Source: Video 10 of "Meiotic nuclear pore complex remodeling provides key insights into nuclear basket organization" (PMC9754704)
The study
The authors use live fluorescence imaging to follow proteins of the nuclear pore complex, especially those of its nuclear basket, as yeast cells go through meiosis. Most of the work is in budding yeast (Saccharomyces cerevisiae); this movie is from the distantly related fission yeast, Schizosaccharomyces pombe.

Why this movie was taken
It is part of a comparison of the two yeasts. A mated S. pombe cell carries SpNup60-GFP (a nuclear basket protein, the ortholog of budding yeast Nup60) and SpPpc89-mCherry (a spindle pole body component, used to stage meiosis). No mutation or drug treatment is described. There are two panels: a colour merge on the left and a greyscale panel on the right. Green is presumably SpNup60-GFP, magenta SpPpc89-mCherry and the greyscale SpNup60-GFP alone; the caption does not state the colours. Each frame is a maximum intensity projection over 8 µm, from a spinning disk microscope at 25 °C. Images were taken every 5 min; 26 frames, no printed clock. Scale bar 3 µm.

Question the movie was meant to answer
Where is SpNup60 as the cell goes through meiosis, and does its distribution change over time?

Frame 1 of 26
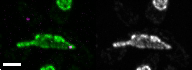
The zygote is in meiotic prophase, at the horsetail stage, and its fused nucleus is being pulled out of shape: SpNup60 outlines a nuclear envelope about 10 µm long, with the Ppc89-marked spindle pole body (SPB) near one tapered tip and a thin extension at the other. In fission yeast, telomeres cluster at the SPB, and dynein pulling on its astral microtubules sweeps the nucleus back and forth, helping homologous chromosomes pair without a classical synaptonemal complex. The single SPB focus fits a stage before spindle formation. One frame cannot show motion, so the SPB leading is an inference; the neighbouring cells' rounder nuclei show how strongly this one is deformed.

SpNup60 sits on the nucleoplasmic side of nuclear pores, in the basket. Here it is almost all at the envelope, with little in the cytoplasm, but unevenly, in bright patches along one flank. These are probably pore-rich regions, although the projection could stack folded membrane.

Two divisions should follow, each with SPBs separating inside a largely closed envelope, then spore formation. In budding yeast, Nup60 leaves the pores transiently in meiosis I and the basket comes apart in meiosis II. The experiment asks whether SpNup60 also detaches, or stays at the envelope throughout.

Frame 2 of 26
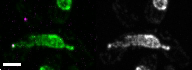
The nucleus has made a horsetail reversal: the single Ppc89-marked SPB now sits at the opposite tip, about 9.5 µm from where it was five minutes ago, while the neighbouring nuclei stayed put. That supports the earlier inference that the SPB leads. In other fission yeast work, dynein pulls on astral microtubules at alternating cell ends; the SPB moves at about 6 µm/min (PMC4831013) and a full oscillation takes around 6 min at 28 °C (PMC8392469). One frame interval could therefore hide a whole stroke or more, and only net shifts can be read here.

The envelope has deformed accordingly. A narrow neck now runs to the SPB, the bulk lags behind, and a short tail trails at the old leading end, probably membrane not yet retracted.

SpNup60 stays on the envelope throughout, with no rise in the cytoplasm. It is sparser along the leading neck but bright at the SPB tip, and the flank patches have given way to one main patch on the trailing bulk. Pores are probably being redistributed as the membrane is pulled, though folding and projection could contribute. There is no sign of detachment in prophase.

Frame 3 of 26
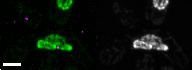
The nucleus has been pulled back on itself: the SPB has left the far tip and moved about 7 µm back toward mid-cell, and the envelope has shortened from roughly 10 to 6 µm. The neck that led to the SPB has gone. The single faint Ppc89 focus now lies along one flank, at a cleft between two bright lobes, with a dimmer dome of envelope behind. This fits an SPB caught mid-stroke after another reversal, doubling the nucleus back past its own bulk. A pause, or the end of horsetail movement, could look the same in one frame. There is still only one SPB focus, so no sign of meiosis I spindle assembly.

SpNup60 remains on the envelope, with no rise in the cytoplasm. Its bright lobes probably reflect pores packed into a slack, folded envelope, plus overlapping layers in the projection, rather than new recruitment. Large changes in nuclear shape have not dislodged it.

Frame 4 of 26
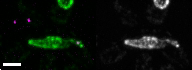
Horsetail movement is still under way: the single Ppc89-marked SPB has moved a net 3.5 µm farther from mid-cell, toward the end where it sat in frame 1, drawing out a thin envelope neck. The previous compact shape was therefore not the lasting end of movement. Whether this is the same stroke or a later one cannot be told, because a full oscillation nearly fits between frames. The nucleus is again about 9 µm long, with its bulk still near mid-cell and a tapered tail on the opposite side, so the envelope is deforming more than the whole nucleus is moving. The SPB lies slightly behind the neck's SpNup60-bright tip; it may have just begun to turn back, although projection could give the same offset.

As the nucleus stretched, the bright lobes flattened into a more even, punctate SpNup60 pattern, supporting the idea that folded or compacted envelope made them bright. SpNup60 is sparse along the neck but concentrated at both tips, probably where pores crowd or membrane overlaps. The cytoplasm remains dim, with no sign of release.

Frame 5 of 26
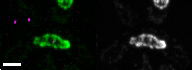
The nucleus has recoiled into a compact phase of the horsetail cycle: the single Ppc89-marked SPB, now faint, lies over the middle of the nucleus, a net 4 µm back from the extended tip. Dynein has probably pulled on astral microtubules reaching the opposite end, though an unseen sweep may have come between. In other work the nucleus is likewise rounded when the SPB passes back through its bulk and extended when the SPB reaches a cell tip (PMC4831013). The thin neck has collapsed into the nuclear bulk and the far tail has drawn in slightly, shortening the envelope from about 9 to 6 µm. The nucleus is still elongated and lumpy, so it has not clearly rounded up, although the first slowing of prophase movement cannot be excluded. One SPB focus still gives no sign of a meiosis I spindle.

SpNup60 now forms a thick, bright cap where the neck retracted, much like the lobes after the earlier recoil. Pore-bearing membrane has probably gathered there in folds. The rest of the rim is beaded around dimmer gaps, and the cytoplasm remains dim, so SpNup60 is redistributing with the envelope rather than detaching.

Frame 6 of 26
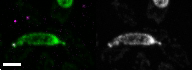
Horsetail pulling is still strong: the SPB has gone from the middle of the nucleus to the end opposite frame 4's leading tip, a net shift of about 6.5 µm. This argues against the slowing considered last time; after 25 minutes dynein is probably still hauling the nucleus, although an unseen sweep could lie between the frames. The single Ppc89 focus coincides with a SpNup60-bright leading tip, and the envelope has stretched from about 6 to 9 µm into a smoother, tapered shape. There is still no sign of a meiosis I spindle.

The former leading end now trails. The nuclear bulk has withdrawn from it by about 2 µm, leaving a thin tail with a bright terminal bead, probably membrane and pores slow to retract or briefly tethered.

SpNup60 evened out along the flanks but stayed strongly concentrated where the bulk meets the tail. Stretching therefore did not erase this cap, so folding alone may not explain it; pores could be crowding at the trailing end, although overlapping membrane remains possible. The cytoplasm stays dim, with no sign of release.

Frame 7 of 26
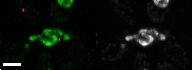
The nucleus has been folded up by another horsetail reversal. The single Ppc89-marked SPB has travelled about 7.5 µm back from the tip it led in the last frame and now lies between the main nuclear mass and a small lobe at the opposite end. Dynein is probably pulling the SPB back past the nuclear bulk, since the envelope has shortened from about 9 to 7 µm and lost its smooth taper. The abandoned leading end persists as a knobbly tail, and the lobe beyond the SPB could be the old tail or a new neck being drawn out. One SPB focus still gives no sign of a meiosis I spindle.

SpNup60 has shifted from the terminal cap into thick, bright arcs around the crumpled centre, so the cap was not a fixed pore domain; folding and pore crowding could both contribute. A faint SpNup60 dot lies apart from the tail, perhaps trailing membrane joined by an unresolved thread. The rest of the cytoplasm stays dim, arguing against general release.

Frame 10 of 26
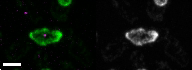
Horsetail movement may be winding down: over these 15 minutes the nucleus has pulled in its extensions and become a compact lens about 5.5 µm long, with the single Ppc89-marked SPB over its middle. The SPB was caught near the same end in each of frames 7 to 9, then lay about 3 µm back. That does not show that it lingered: the opposite tail lengthened to a thin thread, shortened to a bead on the nucleus, and was absorbed, so the nucleus was still being reshaped and sweeps may have passed between frames. Weakening dynein pulling is only a guess. In frames 3 and 5 the nucleus was nearly as short before stretching again, so this could be another mid-stroke. With one SPB focus, there is no sign of a meiosis I spindle.

SpNup60 followed the retracting membrane and now outlines a more continuous rim, brightest at the two ends. The thicker cap stayed after the SPB left that end, so pores or folded envelope probably gathered there. The cytoplasm remains dim, with no sign of detachment.

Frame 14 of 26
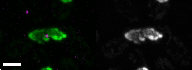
Horsetail movement has not stopped, but it looks gentler. After the compact shape of frame 10, the single Ppc89-marked SPB moved out a net 4 µm over 10 minutes, drawing envelope into a beaded tip and then a hooked neck. It then came back as far over the next 10 minutes and now sits in a cleft at mid-nucleus. The nuclear bulk hardly shifted, and the envelope only reached about 7 µm. Each interval's net SPB shift was only 2–2.5 µm, where earlier ones often reached 6.5–9.5 µm, so dynein-driven pulling is probably weakening late in prophase. In other work, too, the oscillation gives way to confined movement before meiosis I (PMC8392469). Frames 5 min apart can still miss whole sweeps. No second SPB is resolved, so there is no sign of a meiosis I spindle.

SpNup60 first gathered in a bright, pinched-off lobe at the end away from the SPB. As the SPB returned, the lobe opened into thick arcs and a small pocket beside the cleft. This is probably pore-rich, folded envelope being reshaped. The cytoplasm stays dim, so there is still no evidence of detachment.

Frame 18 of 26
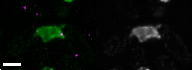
The cell has left prophase and entered meiosis I. The SPB stayed near mid-nucleus as horsetail pulling faded, resolved into two adjacent Ppc89 foci by frame 16, then separated to about 3 µm and now 4 µm, at opposite ends of the nucleus. A bipolar spindle is probably pushing the poles apart within the envelope; the nucleus is still undivided, and without a chromosome marker, anaphase I cannot be called.

SpNup60 changed with this transition. It formed sharp arcs and beads up to SPB splitting; at frame 17, with the poles 3 µm apart, the gaps inside the nucleus were filling while parts of the rim persisted, and now the signal is spread almost evenly across the nucleus. This is the first sign of SpNup60 leaving pores, probably into the nucleoplasm, as budding yeast Nup60 does in meiosis I. Face-on envelope in the projection could contribute, but bleaching alone would not flatten the pattern; the visible edge of a neighbouring nucleus still shows bright beads. The cytoplasm remains dim, so any released protein is largely retained, consistent with evidence that fission yeast keeps its nuclear barrier through meiosis I (PMC4735346). Residual rim and thin envelope extensions suggest detachment is incomplete.

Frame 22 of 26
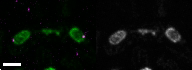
The cell has completed the nuclear separation of meiosis I, and SpNup60 has returned to the envelope. The SPBs held about 4 µm apart for 10 minutes, probably a metaphase I spindle, then moved to 6.4 and 11.6 µm in the next two intervals, as expected for anaphase spindle elongation. The nucleus became a dumbbell, then two compact ovals with one SPB at each outer end.

SpNup60 was most diffuse midway through the plateau, at frame 19, when its rim was no brighter than the interior. A faint rim was back at frame 20, just before visible elongation but no stronger than at frame 18, so the order of return and anaphase onset is not secure. The rim was clear on both dumbbell lobes and is now on both daughters, sharper on one, with a dimmer interior. This reversal strengthens the case for transient detachment into the nucleoplasm, although changing nuclear shape also affects the projection. The low cytoplasmic signal fits retention inside a largely closed envelope.

Patchy SpNup60 persists midway between the daughters, probably on pore-bearing membrane of the former bridge. In fission yeast mitosis, pores in this midregion, Nup60 included, are dismantled and the envelope opens locally (PMC11148042, PMC11228871); faint signal toward the daughters means severing cannot be judged.

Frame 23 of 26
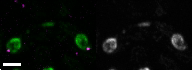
Anaphase I is still carrying the daughter nuclei apart, into the two arms of the bent zygote. The straight distance between the SPBs grew only from about 11.6 to 13.2 µm, against roughly 5 µm in the previous interval, but that understates the movement: the nuclei shifted to one side while the midzone remnant moved the opposite way, leaving it about 3 µm off the line between them. If the spindle bows through the remnant, its path lengthened from about 12 to 16 µm, so elongation may have slowed only modestly. Microtubules are unlabelled, and a slack or severed bridge could also drift.

The remnant shortened from about 3 to 2 µm into a smoother bar, probably pore-bearing bridge membrane being gathered or cleared. A faint SpNup60 dot lies between it and one daughter, whose envelope is rounding up but keeps a point on that side. The bridge is thus thinning, but complete severing is still unproven.

SpNup60 remains on both daughter rims, patchily and brightest on the bridge-facing side of the rounder nucleus. Each nucleus has one resolved SPB, with no sign yet of meiosis II spindles or a second release.

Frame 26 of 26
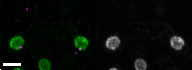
The cell has finished meiosis I and appears to be between divisions. The midzone SpNup60 bar disappeared within five minutes, leaving a dot beside one daughter that vanished by the next frame, so the bridge remnant was probably dismantled and its pores dispersed or degraded. The 8 µm projection makes simple loss of focus less likely.

The anaphase spindle has probably disassembled too: the SPBs came back from about 13 to 9.7 µm apart, while the nuclear centres moved closer by less than 1 µm. Most of this shift is therefore the SPBs travelling around the nuclei, or the nuclei rotating, as outward force ended. Both envelopes lost their points and rounded up by frame 25.

SpNup60 remains on both rims as fine puncta, with mottled interior signal that probably includes face-on pores. Each nucleus keeps one resolved SPB; the nearby detached Ppc89 focus is not evidently a second. The movie thus supports a transient, meiosis I redistribution followed by re-association, but ends before showing whether meiosis II repeats it.

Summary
In fission yeast meiotic prophase, dynein pulls on astral microtubules to sweep the nucleus by its SPB, helping homologues pair. From 0 to about 30 min, the single Ppc89-marked SPB repeatedly crossed the zygote and the envelope stretched to 9–10 µm, then folded back to 6–7 µm. Net SPB shifts were smaller from about 45 to 65 min, probably as dynein pulling weakened, although 5 min sampling misses whole strokes. SpNup60 stayed on the envelope throughout, moving with it.

The SPB resolved into two foci by 75 min, and these were about 3 µm apart at 80 min and 4 µm at 85 min, presumably on a meiosis I spindle. As they parted, SpNup60 lost its sharp rim and spread across the nucleus, most evenly at 90 min. The SPBs held their spacing until about 95 min, when a faint rim was back. They then separated to 11.6 µm by 105 min, and SpNup60 outlined two daughter nuclei. A midzone bar was gone by 115 min, and at 125 min both daughters were round, with SpNup60 on their rims.

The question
SpNup60 is at the nuclear envelope in prophase, becomes diffuse across the nucleus early in meiosis I, and returns to the envelope around anaphase I. Its distribution therefore changes, transiently. Frames 1–16 show envelope retention, frames 17–19 the loss of the rim, frames 20–22 its recovery, and frames 23–26 its persistence on both daughters.

The movie answers the question clearly for redistribution in meiosis I, but only partly overall. Detachment from pores is inferred: there is no core pore marker, and projection mixes interior signal with face-on envelope. In the paper's budding yeast movies, Nup60 loses its rim in meiosis I while the transmembrane nucleoporin Pom34 keeps one, so such a loss need not come from nuclear shape alone; the equivalent core marker is not shown here. Some rim remained at frame 18. Meiosis II is not shown, and this is one cell.

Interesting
1. A faint SpNup60 rim was back one frame before the spindle visibly elongated. Rebinding may therefore not require anaphase and could follow an earlier change in kinase activity. In the budding yeast movie Nup60 was still diffuse in the first elongated nucleus, so the two yeasts might differ in timing. Confidence is low, since it rests on one frame at 5 min sampling. Faster single-plane imaging with a core nucleoporin and securin or cyclin would order the events; conditional Polo or CDK inhibition would test control.

2. During horsetail movement, SpNup60 gathered at tips and trailing lobes and thinned along leading necks. Tension may redistribute pores, but folded membrane could look the same. Confidence in pore crowding is low to moderate. A membrane marker plus a core nucleoporin, imaged in 3D every few seconds with and without dynein heavy chain (Dhc1), would separate these.

3. A SpNup60 bar persisted between the daughters, shortened and disappeared. Local bridge disassembly could clear it, as in mitosis, where loss of midregion pores opens the envelope and spindle disassembly depends on this (PMC11148042, PMC11228871). Here the SPBs moved back toward each other mostly after the bar had gone, which fits that order. Confidence is high for the disappearance, low for its fate. A core nucleoporin, a membrane marker and an *imp1* deletion, which blocks midregion pore disassembly in mitosis (PMC11148042), would test bridge disassembly; photoconversion would trace the pores.

